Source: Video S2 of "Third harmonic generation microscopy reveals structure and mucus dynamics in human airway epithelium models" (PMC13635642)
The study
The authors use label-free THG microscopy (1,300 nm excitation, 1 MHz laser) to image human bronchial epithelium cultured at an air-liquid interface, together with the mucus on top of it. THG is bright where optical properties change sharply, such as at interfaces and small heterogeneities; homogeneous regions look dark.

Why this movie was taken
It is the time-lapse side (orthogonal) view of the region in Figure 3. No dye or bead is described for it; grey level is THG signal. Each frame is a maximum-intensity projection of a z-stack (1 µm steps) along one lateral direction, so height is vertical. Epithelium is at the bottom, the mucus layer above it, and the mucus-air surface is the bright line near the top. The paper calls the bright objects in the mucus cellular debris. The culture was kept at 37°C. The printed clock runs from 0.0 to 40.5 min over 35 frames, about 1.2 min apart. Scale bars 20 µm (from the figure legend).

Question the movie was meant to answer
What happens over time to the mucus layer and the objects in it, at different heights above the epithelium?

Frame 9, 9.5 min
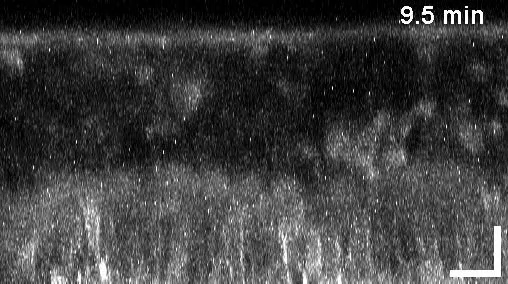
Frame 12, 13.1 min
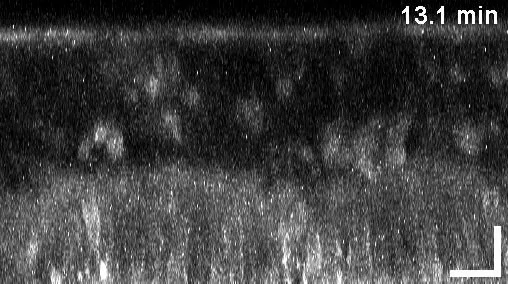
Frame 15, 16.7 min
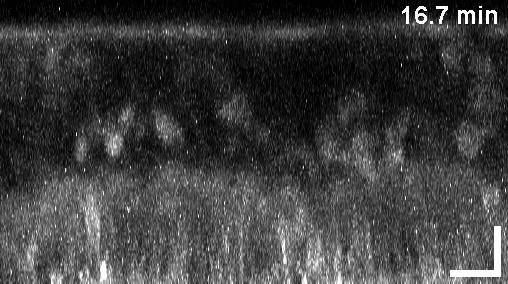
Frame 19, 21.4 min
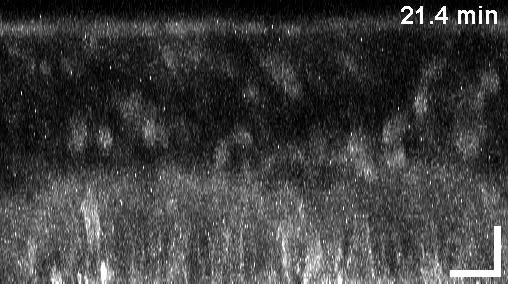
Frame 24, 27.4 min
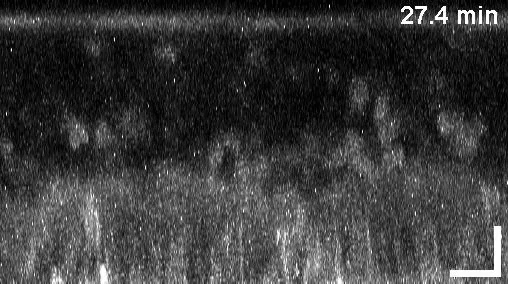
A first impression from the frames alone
The mucus layer thickens by about 10 µm, with a delayed start and a plateau. The air surface stays level until about 9.5 min, rises by roughly 10 µm by about 35.7 min, then levels off. The epithelium keeps its position, so focus or stage drift alone is unlikely. Delayed onset and plateau look more like a passing or piling-up mass of mucus, or a triggered secretion or hydration response, than steady drift. Evaporation would thin the layer. The background describes no stimulus. The cause is inference; local heating, a meniscus change or condensation in the heated chamber could also contribute.

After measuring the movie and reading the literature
Airway mucus layer slowly thickens during imaging
In a cultured human airway lining filmed for 40 minutes, the mucus surface stayed level for about 10 minutes and then rose about 9 µm above nearly stationary cells; the one comparable recording in the paper also rose, at a similar speed, but the cause (water gain, secretion or mucus moving sideways) was not tested.

The cause of this rise was not tested by any movie here, so only the rise itself is firm.

In Video S2 the mucus-air boundary stays level for about ten minutes, climbs at about 0.38 µm per minute until about 35.7 minutes, then nearly stops: 9.4 µm on average, in 12 of 12 column bands. Three bands fit poorly, and a smooth cubic fits as well as the hinged line, so a slow start and a flattening are safe but sharp corners are not. The plateau spans five frames, was seen once, and touches the frame edge at far left.

The cells do not rise with it. Template matching puts them 1-3 µm lower by the end, so common stage drift cannot make the rise. Added together, a layer of about 53 µm gains about 10-12 µm. The objective looks from below through water, so the air surface should not distort height. Epithelial signal fades throughout, which I cannot explain.

The one comparable recording, the 1 MHz half of Video S7, also rises: about 6.6 µm in 21 minutes by its edge, or 8-11 µm by its peak, in 6 of 6 bands, slow at first and then 0.39 µm per minute. That makes 2 of 2 comparable recordings, too few for a general rule. The onset differs (4 against 10.6 minutes), and rates within S2 vary from 0.31 to 0.53, so the matching mean rate may be chance. The 80 MHz half thins strongly, which shows that the method sees both directions. Against the pattern, the surface falls before nebulisation in Video S4, though that is a CF culture with coarse, drift-corrected steps.

I favour net water gain in the warm humidified chamber, at about 50%: condensation or ordinary secretion, not separable. Sideways arrival of mucus, especially along the projected axis, and meniscus or tilt relaxation remain possible; the uneven rise and late dip at right speak for them. Debris near the cells did not lift, and the grey-level ratio was not steady, so neither proves swelling or dilution.

The paper says no decrease in thickness was detected and does not report an increase; Figure S6 shows the higher 1 MHz surface without comment. Figure 3 could not be opened. The nearest paper I opened found unstimulated mouse cultures steady for five hours in tightly controlled humidity. What is left as new is an unreported rise, cause unknown. Decisive tests are unscanned fields, a logged humidity step, fixed cultures and secretion blockers.

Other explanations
1. Passing or piling-up mucus (first reader), about 20%. For: mucus moves; rise larger at left; late dip at right. Against: no ordered onset across bands, no crest; a second recording also rises. Not excluded: transport along the projected axis.
2. Triggered secretion as an event, about 10%. For: delay and plateau. Against: no stimulus described, second recording rises too. The mucus/epithelium grey ratio goes 0.32 to 0.22 but not steadily (0.35 at frames 4 and 19), so it is no dilution proof.
3. Tilt or meniscus relaxation without water gain, about 12%. For: uneven rise; S7 surface strongly sloped. Against: all bands rise. Untested outside 200 µm.
4. Focus/stage drift or optical scaling, about 5%. Epithelium moves the opposite way by 1-3 µm; water immersion from below. Fading epithelial signal (S7 137 to 115) shows some optical or sample change that I cannot explain.
5. Laser heating, under 5%. The 80 MHz, 36 mW exposure thins the layer, but differs from 1 MHz in power and repetition rate, so it is not a dose test.

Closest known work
Nearest opened: PMC12701019 (passages), label-free reflection confocal height of the airway surface layer over time. Same: label-free height, no added fluid. Differs: humidity above 98%, wild-type mouse cultures, held at 8.8 µm for 5 h. Left as new: an unreported, unstimulated rise of about 20% on a 53 µm human layer, seen in 2 of 2 comparable recordings, cause untested.
PMC4975472 (opened): simulated swirling mucus with a central surface peak. Same: transport shapes the surface. Differs: model, not a measured rise.
PMC3553101 (opened): micro-OCT depth. Same: label-free depth. Differs: no unstimulated thickening in the passages read.
PMC10575720 (opened): meniscus volume after forskolin/IBMX. Differs: stimulated, endpoint.
Not opened, abstract openings only: PMC10392678, water on mucus partly condensed from humid air; PMC3360607, drug-driven height increase.

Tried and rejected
Frame clipping as the plateau: rejected except at far left. Common z drift: rejected. Travelling front along x: no ordered onset. Uniform swelling: right and mid clusters stayed within 1 px late in the movie, while far-right debris moved 7 px and left debris 9 px downward; these lie close to the cells, so the test neither supports nor excludes swelling, and no lifted low object was found. Gradient-based epithelial top too noisy. Automatic 80 MHz surface trace jumped in some bands; the kymograph is the evidence there. S7 epithelial edge in one band jumped to 830 at one sampled time, noise or debris. A quadratic or cubic was not fitted to S7.

